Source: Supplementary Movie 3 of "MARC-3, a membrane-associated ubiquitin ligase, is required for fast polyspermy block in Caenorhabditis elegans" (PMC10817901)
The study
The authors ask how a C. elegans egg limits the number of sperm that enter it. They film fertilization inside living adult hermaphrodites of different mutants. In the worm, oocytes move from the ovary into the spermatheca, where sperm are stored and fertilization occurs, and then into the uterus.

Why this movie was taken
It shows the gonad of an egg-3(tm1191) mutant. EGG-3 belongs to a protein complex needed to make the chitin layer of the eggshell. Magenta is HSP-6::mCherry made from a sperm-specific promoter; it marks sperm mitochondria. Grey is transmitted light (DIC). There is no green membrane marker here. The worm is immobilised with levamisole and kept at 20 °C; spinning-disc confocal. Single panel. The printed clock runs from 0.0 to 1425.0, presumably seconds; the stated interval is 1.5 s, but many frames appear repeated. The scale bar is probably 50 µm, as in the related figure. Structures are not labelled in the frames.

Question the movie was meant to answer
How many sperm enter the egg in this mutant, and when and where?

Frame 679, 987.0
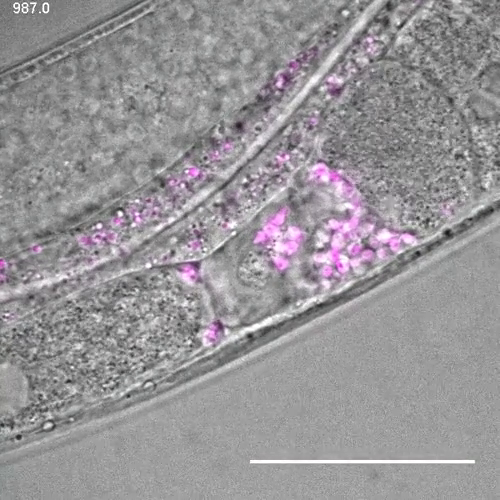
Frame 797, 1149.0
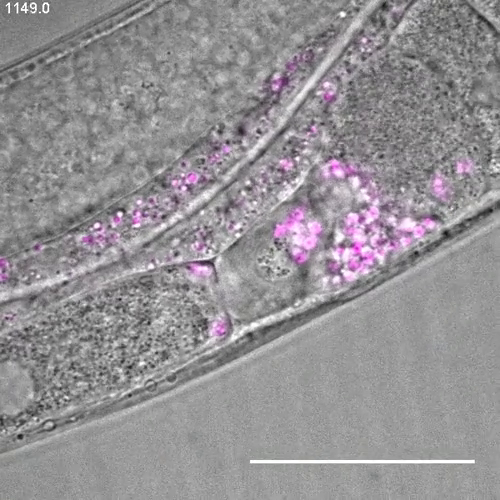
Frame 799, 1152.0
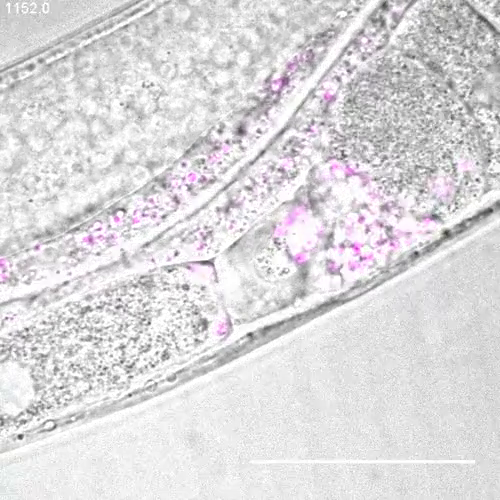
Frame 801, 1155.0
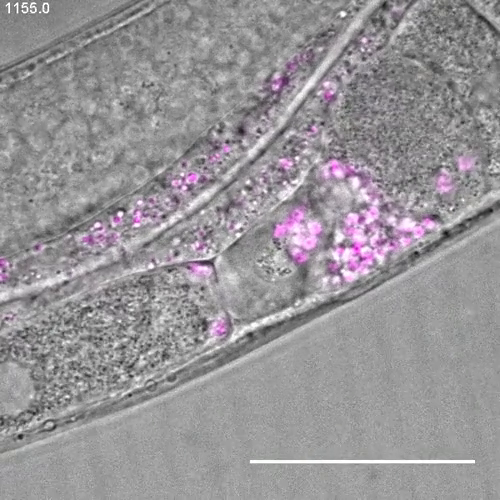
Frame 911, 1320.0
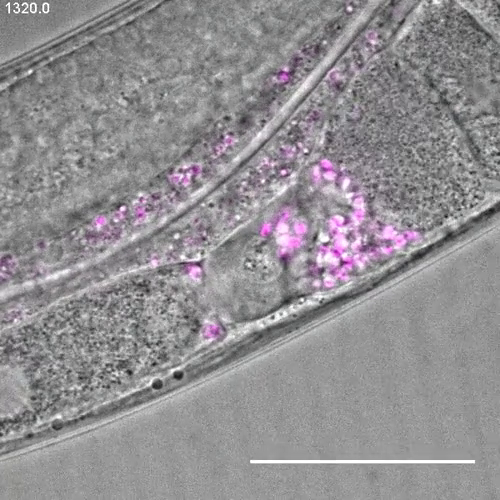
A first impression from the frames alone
Two separate groups of paternal mitochondria change their spacing inside one egg. Seen: two loose, dim HSP-6::mCherry groups lie among the yolk granules, away from the packed bright sperm. They close from about 13 to 7 µm apart between 1080 and 1149 s without merging. A fainter pair was present at about 915-942 s. Whole-egg drift or a lurch of the gonad cannot change the spacing between them. Known from other work cited in the notes: one sperm's mitochondria normally travel as a single cloud. Inference: two sperm entered. A single split cloud remains possible.

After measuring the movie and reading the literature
Two sperm's mitochondria drift together inside one egg
In one worm egg that the authors already mark as entered by two sperm, the two clusters of sperm mitochondria come to within about half their first distance and then part slightly, and the moving, squeezed egg contents around them explain a large but not exactly measurable part of this.

What cannot be tested comes first: with no DNA or membrane marker and no z-stack, neither sperm number nor true 3D distance can be measured. Everything below is one egg, in one movie, during one approach.

After fertilization the worm egg finishes meiosis while its yolk is stirred, and one sperm's mitochondria normally ride along as a cohesive cloud (PMC11288632). This egg, from a mutant lacking EGG-3, holds two clouds.

The observation holds. Between frames 741 and 801 the clouds go from about 13 to 6.4 um apart without merging, with jitter of about 0.15 um. They then part to about 8 um and their joining line turns by about 90 degrees. The left cloud is only entering focus at the start, and the right one leaves at the end. A weak earlier pair is visible at about frames 639-649.

One part of the first reader's argument fails. A lurch can change the spacing, because the egg is soft: yolk beside the left cloud moved farther than yolk beside the right one. As a control I followed yolk with the magenta masked out. Free yolk tracers started at the clouds' positions close from 12.3 to 7.6 um by frame 789, and 3 of 4 pairs placed elsewhere in the egg also converge. So convergence does not need sperm.

Several measurements weaken a full account by yolk. Forward predictions explain about 55-80% of the closing up to frame 789; backward ones about 40-45%, or even the wrong sign with the smallest ring. Yolk tracking misses the late reopening, and relative steps correlate at only 0.3. Tracking error, focus change or a small independent movement could fill the gap. Carriage by moving, deforming yolk is the best-supported main cause; what drives the yolk was not tested.

That two sperm entered is already published for this very egg. The movie pauses with the authors' arrows on the first entry, the second entry and these two clouds at 1114.5 s, and Fig. 6B prints the same frames. The text counts a second entry in 7 of 25 egg-3 zygotes, with four timed at 198-238.5 s. A split single cloud stays possible but unlikely; an older egg in the movie shows two small dots late on, its sperm number unknown.

Movie 2, from another mutant, also shows two arrowed clouds, about 6-7 um apart, but its later spacing cannot be measured.

What I did not find in the paper is only the distance curve. It follows from two known facts: two sperm are present, and sperm contents move with the cytoplasm. Interest is low.

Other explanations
1. One sperm's cloud that split (about 6%): for, no DNA marker, cohesion not measured in egg-3 here, and an older egg in this movie shows two small dots near the pronuclei at frame 337, after one group earlier (sperm number unknown, later stage); against, authors' separate second entry and two compact groups of similar signal. 2. Active attraction of the two sperm complexes (about 5%): for, 20-60% of the closing is not captured by yolk tracking; against, tracking error is as large, sperm-free yolk converges too, and the groups later part. 3. Focus, tilt or egg rotation as the main cause (about 20%): for, one group enters focus, the other leaves, and the joining line turns about 90 degrees; against, yolk in the same plane converges. 4. Groups outside the egg membrane (about 2%): against, dim, among yolk granules and moving with them; no membrane marker. 5. Splice or display artefact (below 1%): frozen and flash frames found and excluded, trend continues across them.

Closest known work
PMC10817901 (opened, source): same egg, same two groups, explained as two sperm; spacing not measured. PMC11288632 (opened, eLife 2024): one sperm's mitochondria and DNA form a cohesive cloud moved by cytoplasmic streaming in meiotic zygotes; movement rises at anaphase I; differs in having one sperm per egg in the passages read. Left as new: only the distance curve of one two-sperm egg. PMC8290264 and PMC3937010 (abstracts only): paternal mitochondria stay clustered after fertilization.

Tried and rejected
My earlier wording that yolk accounts for the net change was too strong; ring-size, backward and sperm-free tracer tests narrowed it. Frozen stills at frames about 155-165, 325-333 and 765-773 handled or excluded; flash frame 799 dropped. First peak list uses an uncorrected clock and catches stored sperm outside the egg; replaced by local centroids. Unmasked yolk tracking repeated with magenta masked and a known shift. Movie 2 spacing after frame 400 rejected as unresolvable.

